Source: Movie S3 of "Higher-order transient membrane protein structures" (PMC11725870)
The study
The authors examine how receptors, an ion channel and an enzyme of signalling pathways are arranged in the plasma membrane. Much of the work uses HL-1 cells, an immortalized mouse line that resembles atrial heart muscle cells, with these proteins at their natural levels.

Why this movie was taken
It is part of the basic description of signalling in HL-1 cells. Confluent, living cells are loaded with the calcium dye Fluo-8 AM (green, brighter when calcium inside the cell rises). Here they are treated with 10 µM carbachol, which activates the muscarinic type 2 receptor (M2R). Companion movies show cells at basal level, or with 10 µM isoproterenol or 10 µM adenosine. There is one panel, with no printed label, clock or scale bar in the frames seen; the treatment is taken from the file number and caption. Frame interval, real duration, scale and the time of carbachol addition are not given. Many frames in the file are repeats.

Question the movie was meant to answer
How does calcium inside HL-1 cells behave over time in the presence of carbachol?

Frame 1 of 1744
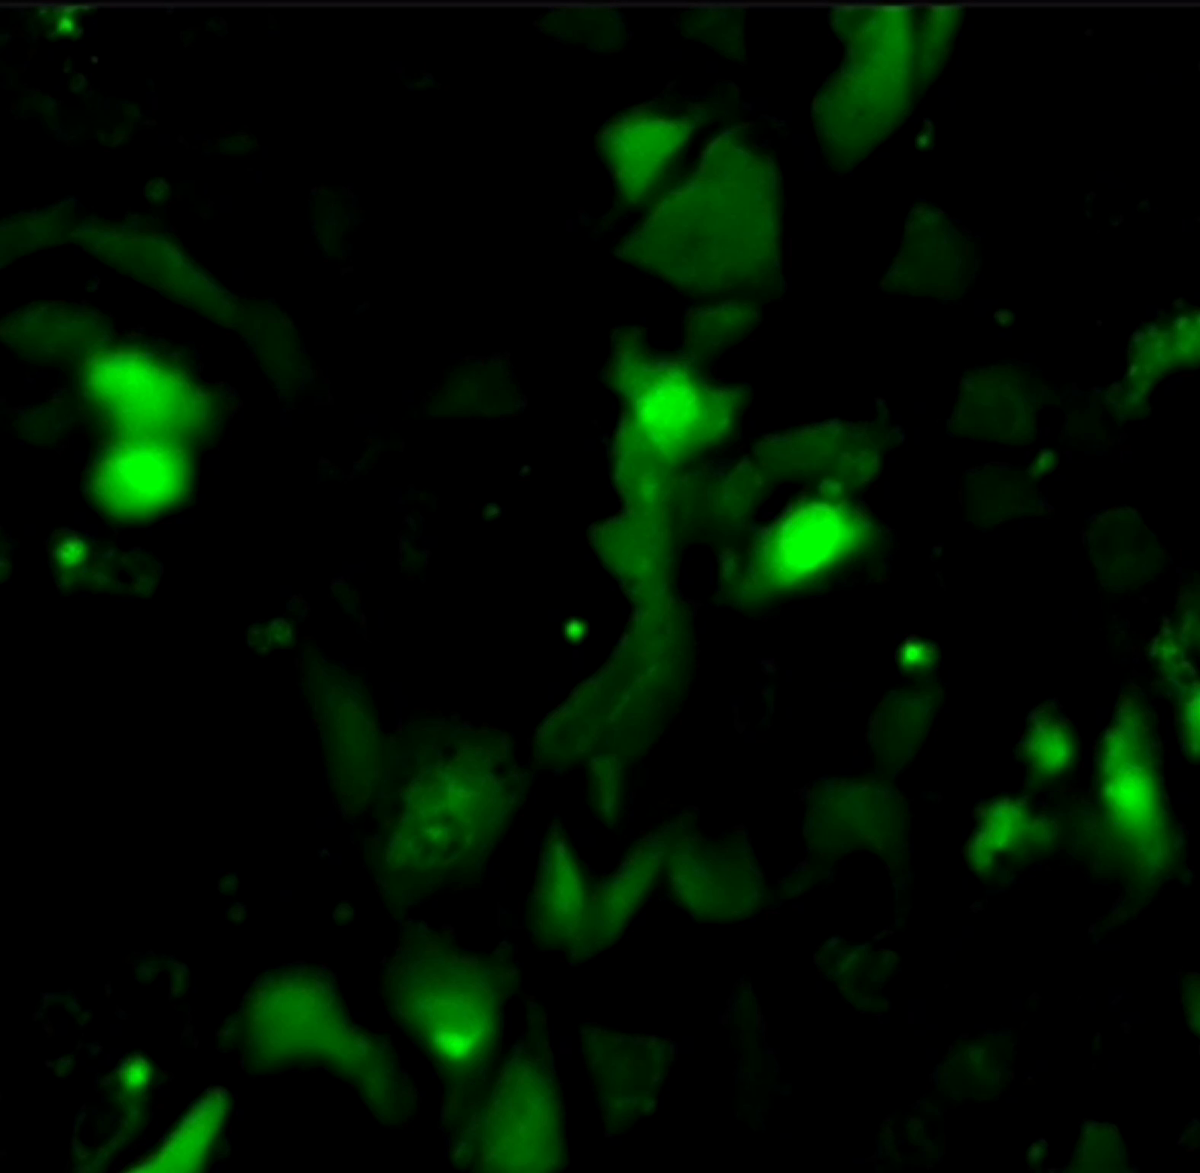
HL-1 cells keep much of the excitability of atrial muscle. In such cells, depolarization opens L-type calcium channels, the entering calcium triggers ryanodine receptors to release more from the sarcoplasmic reticulum, and SERCA and the sodium-calcium exchanger then clear it. Gap junctions can spread this excitation through a confluent layer, and HL-1 cultures often fire spontaneously. Carbachol acts against this through M2R and Gi/o: Gβγ opens GIRK potassium channels, pulling the membrane away from threshold, while Gαi restrains adenylyl cyclase and lowers cAMP support for pacemaking and calcium entry. The movie therefore asks whether calcium transients become rarer, smaller or absent.

At this instant the cells differ widely in Fluo-8 signal: polygonal and elongated cells are dim to moderate, even where they touch, while a few compact or rounded cells are very bright. Those may hold high calcium, perhaps because they are stressed, but Fluo-8 is not ratiometric, so thickness and dye loading could also explain them. Since the culture is described as confluent, the dark areas probably contain poorly loaded or low-calcium cells. One broad cell has mottled signal around its centre, possibly dye trapped in organelles. A single frame cannot separate resting calcium from a transient, nor show whether carbachol has acted yet.

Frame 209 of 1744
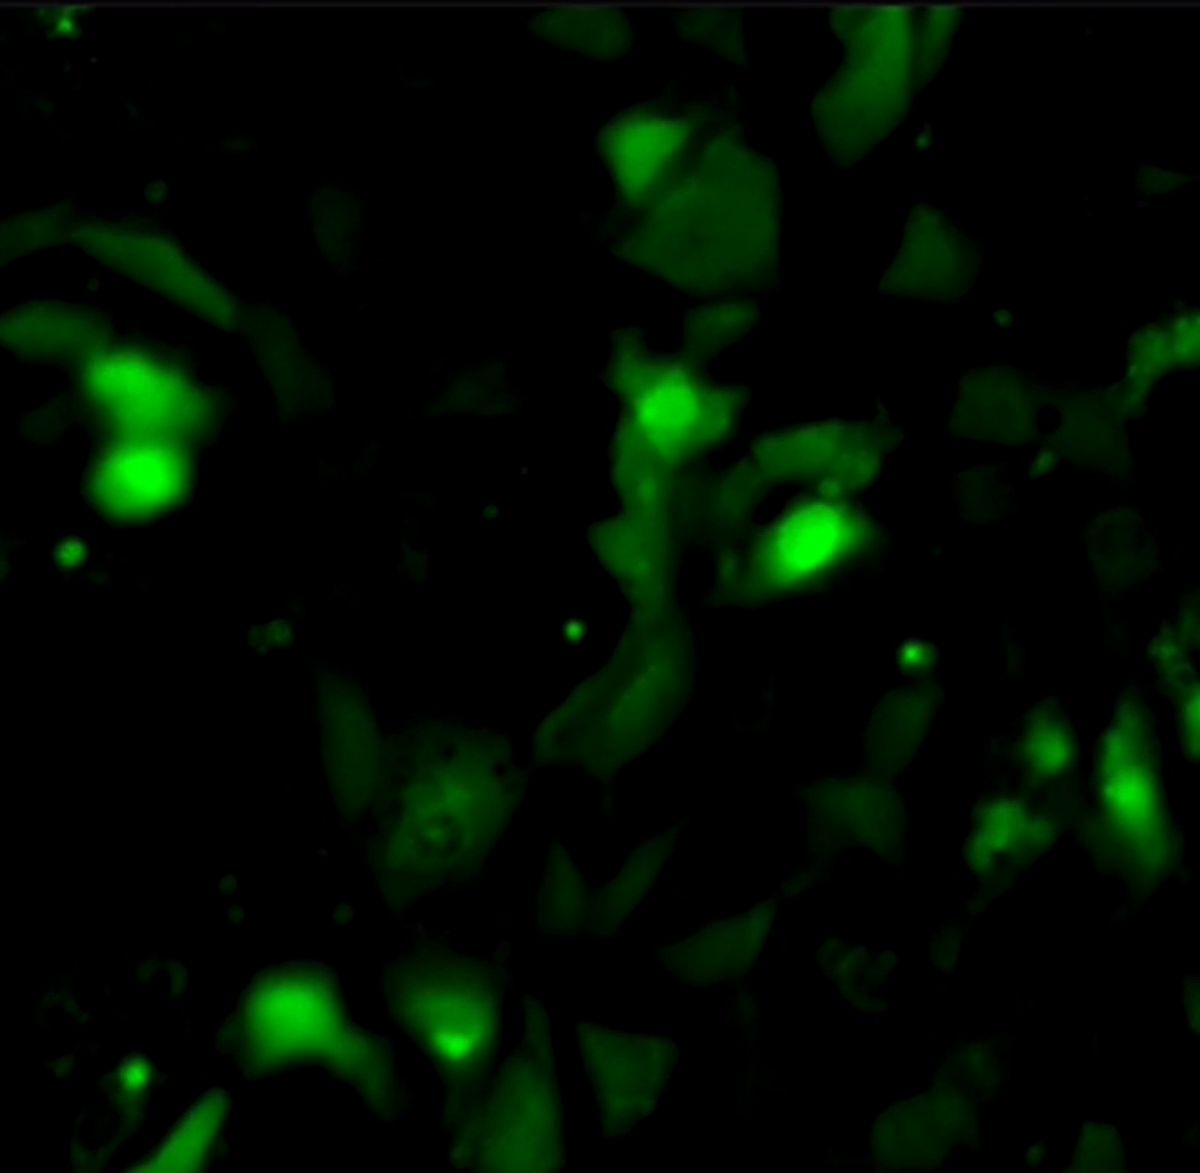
Calcium rises and falls cell by cell here, without a shared beat across the layer. The V-shaped pair and its neighbour lose Fluo-8 signal steadily, the neighbour vanishing first, while a previously dark cell just below it appears late. A triangular cell and others elsewhere brighten, so bleaching alone cannot explain the pattern. Still, the whole layer loses about an eighth of its signal and a small bright particle fades by about a quarter, so slow bleaching or dye loss probably runs underneath. The falling cells are probably clearing calcium through SERCA and the sodium-calcium exchanger, and the rising ones releasing or admitting it.

Touching cells often diverge, so gap-junction coupling is not imposing one rhythm. The untreated companion culture shows a layer-wide rise about every 120 frames, so one or two would be expected here if the frame spacing matches. M2R-driven GIRK current could suppress them; 10 µM carbachol does open GIRK channels in HL-1 cells (PMC11725812). The emerging cells support the idea that dark areas hold low-calcium cells. The brightest rounded cells fall by less than a tenth, but some sit at the display ceiling, so their steadiness says little about calcium.

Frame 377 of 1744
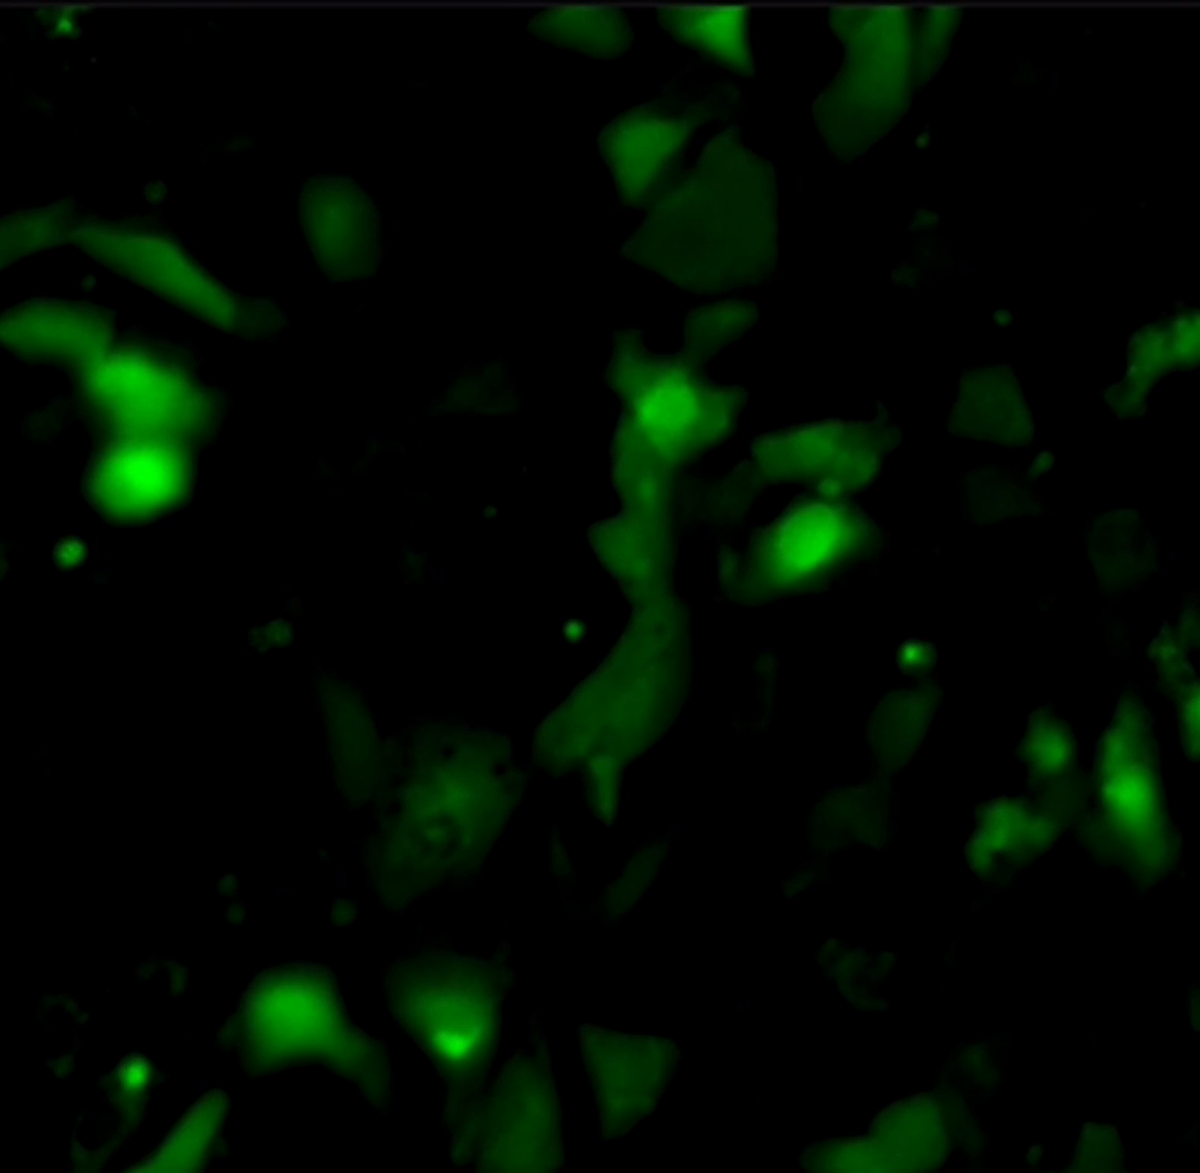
Individual cells are completing whole calcium transients, so calcium cycling continues. One previously faint cell near the edge of the layer brightens gradually, peaks midway through the interval, then fades almost completely. One arm of the V-shaped pair dims, brightens again as its partner fades, then dims once more. That recovery argues against dye leak or bleaching there and supports repeated release or entry followed by clearance.

Timing differs between cells: a triangular cell declines steadily throughout, an oval one rises slowly, and a cell in the upper group brightens mainly late. These rises take about 40 frames or more, nearly as long as the falls, whereas a shared rise in the untreated companion culture is complete across the whole layer in about 20 frames. They therefore look unlike action-potential-triggered transients, though unmatched frame timing limits this comparison. Local store release through IP3 receptors is possible, perhaps driven by Gβγ acting on PLCβ; Gq-coupled muscarinic receptors are a weaker guess, since M2 is the predominant muscarinic subtype in HL-1 cells (PMC3605596). The compact bright cell beside the column and the column's top lose about a fifth to a quarter of their signal, while the bright rounded pair falls by a tenth or less.

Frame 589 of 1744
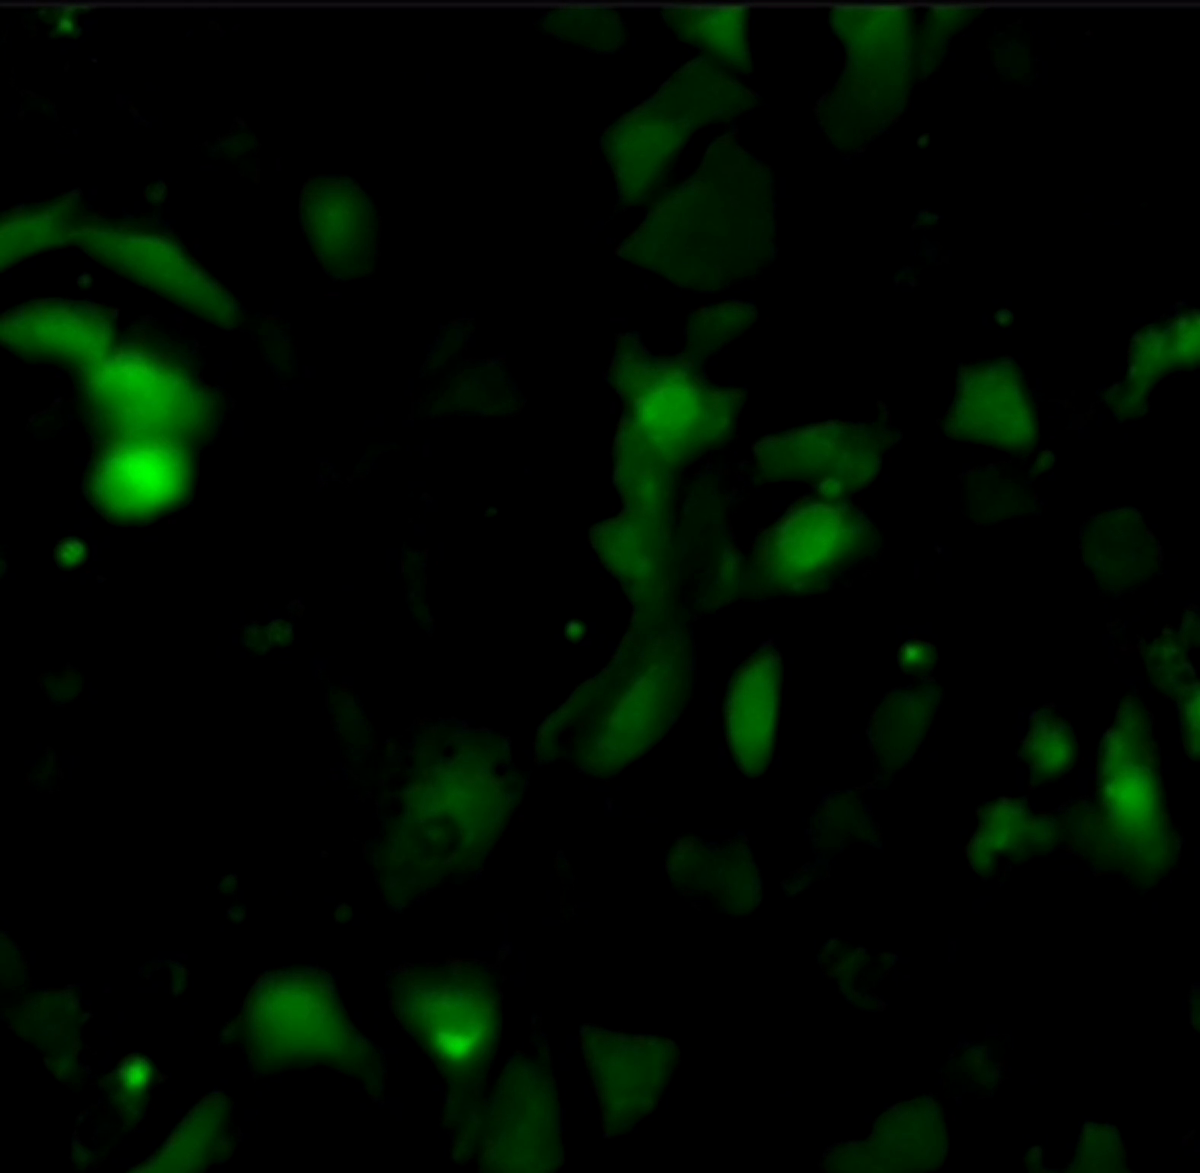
HL-1 cells are still firing separate calcium transients, and their kinetics differ between cells. In one previously dark oval cell at the upper edge, Fluo-8 signal climbs within about 40 frames early in the interval and takes about twice as long to lose half of it, ending almost gone. That fits regenerative store release through ryanodine or IP3 receptors, followed by slower clearance. A nearby triangular cell peaks later and also fades.

By contrast, a spindle-shaped cell beside the central column climbs steadily from near invisibility and is still bright at the end, as is a four-sided cell that rises mainly late. Slow entry, including store-operated entry, or continued IP3-driven release could sustain such rises, but this is a guess.

The compact bright cell beside the column and the column's top keep losing signal, faster than the bright rounded pair, so bleaching is probably not the only cause. Still no rise recruits the layer, although the untreated companion culture would have produced nearly five in as many frames. Between its shared rises that culture shows almost none of these solitary rises, so carbachol accompanies a change of pattern, with coordinated excitation held off while local calcium activity continues. This fits M2R restraint, if the frame spacing matches.

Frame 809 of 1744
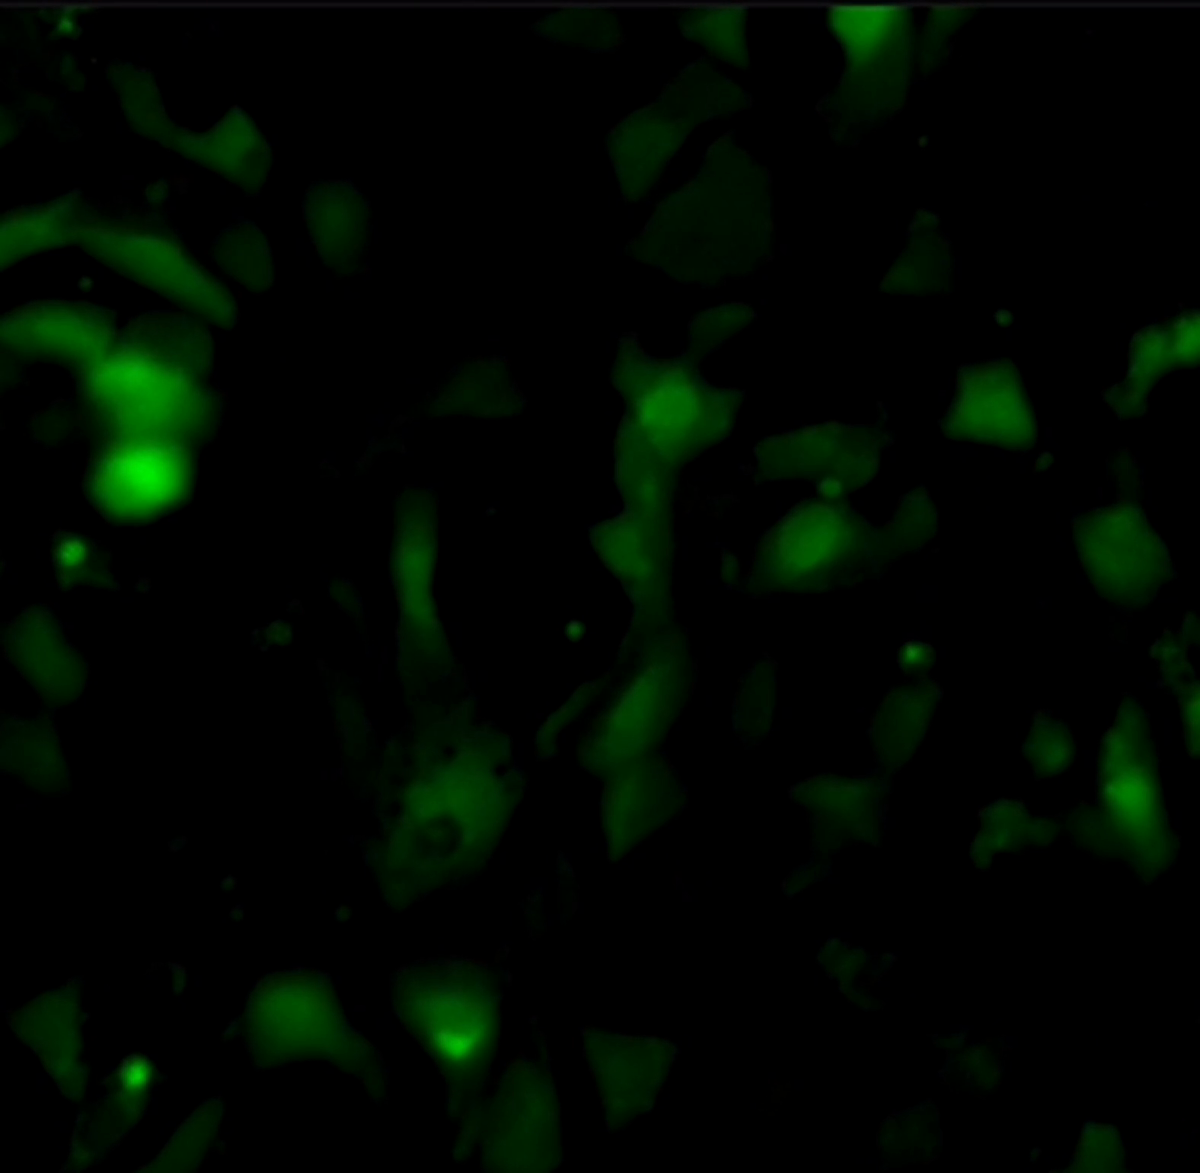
HL-1 cells keep passing through separate calcium transients, with some returning toward rest as others begin. The spindle-shaped cell beside the central column, which climbed earlier, now loses nearly all its Fluo-8 signal, so its slow rise was part of a reversible transient and sustained calcium entry is not needed to explain it. Below it, a lobed cell brightens early and then takes about three times longer to fade, fitting quicker release followed by slower clearance, probably by SERCA and the sodium-calcium exchanger.

Meanwhile previously dark cells emerge: two neighbours at the layer's edge in succession, then an elongated cell above the broad mottled one and a cell at the column's foot. The neighbours' sequence could reflect calcium or IP3 crossing gap junctions, but independent firing would look similar. The column's top loses about a fifth of its signal and the bright rounded pair less than a tenth, and no wave recruits the layer. Solitary rises also appear in the companion culture given adenosine, whose A1 receptors likewise open GIRK through Gβγ (PMC11725812). They may therefore belong to Gi-restrained cells in general rather than to a special muscarinic action, though each culture is a single field.

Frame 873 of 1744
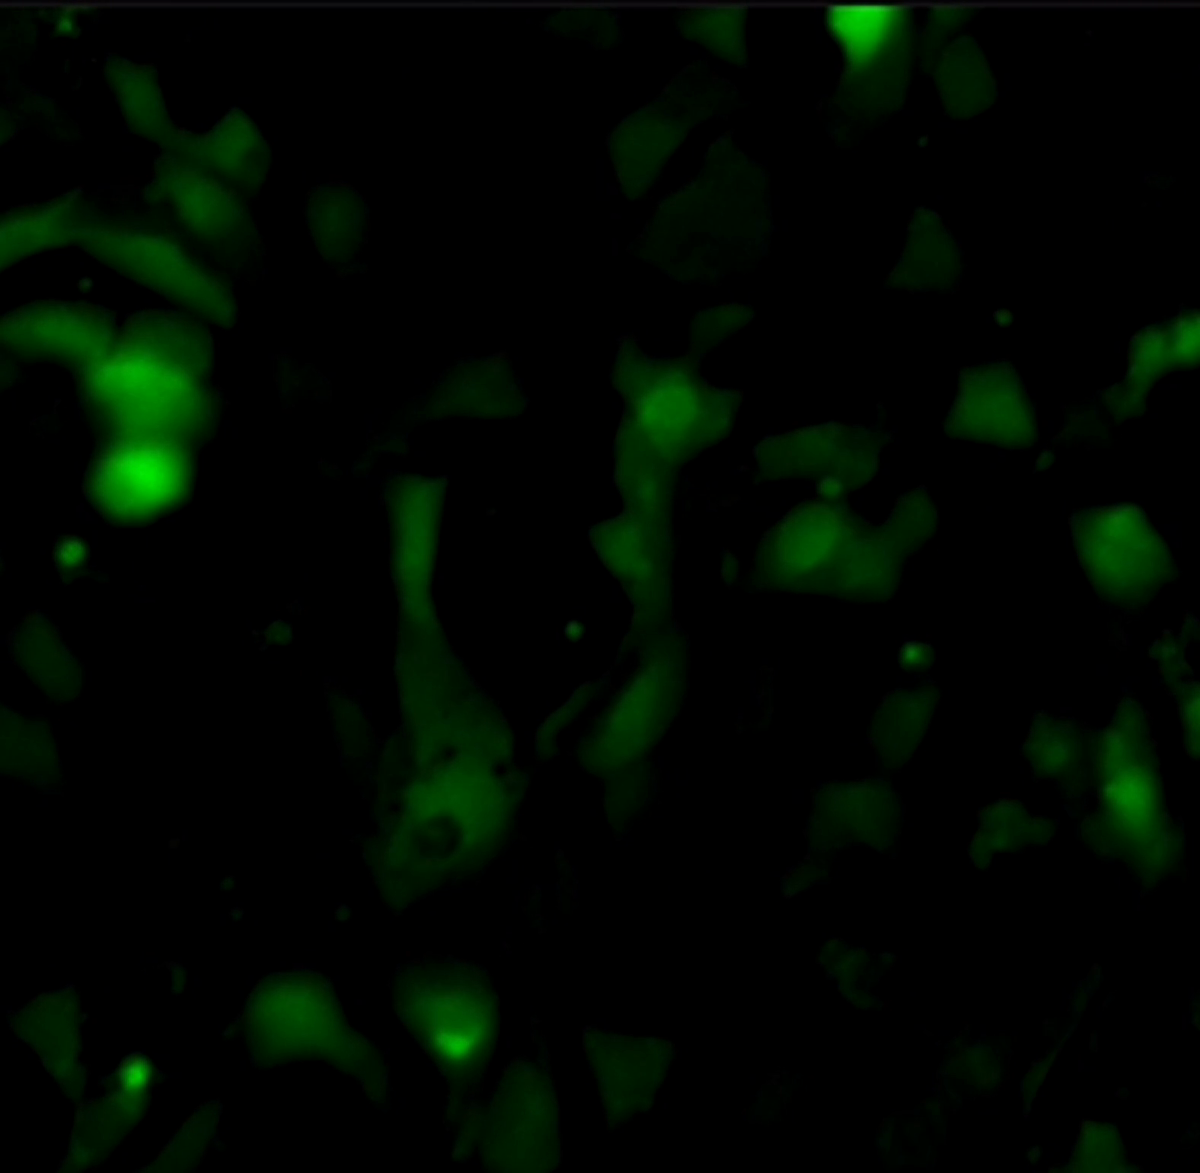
HL-1 calcium signals now also seem to spread within cells, rather than only rising and falling in whole cells. Between the arched cell and the branched cell near the brightest rounded pair, Fluo-8 signal fills an oval patch, extends along the gap over roughly 30 frames, then fades at its starting end while the far end brightens and stays bright. A propagating release, each patch of reticulum triggering the next through ryanodine or IP3 receptors, could do this. So could overlapping neighbours firing in turn or, if frames are far apart, a cell changing shape. Likewise, the elongated cell's signal extends early toward the broad mottled cell and persists, and a gap between a bright cell right of the column and its tail fills in.

The column's foot cell loses most of its signal, making its earlier rise a reversible transient. A very bright cell at the layer's upper edge brightens further, so its dye was not saturated. The rest change little, so activity under carbachol remains local.

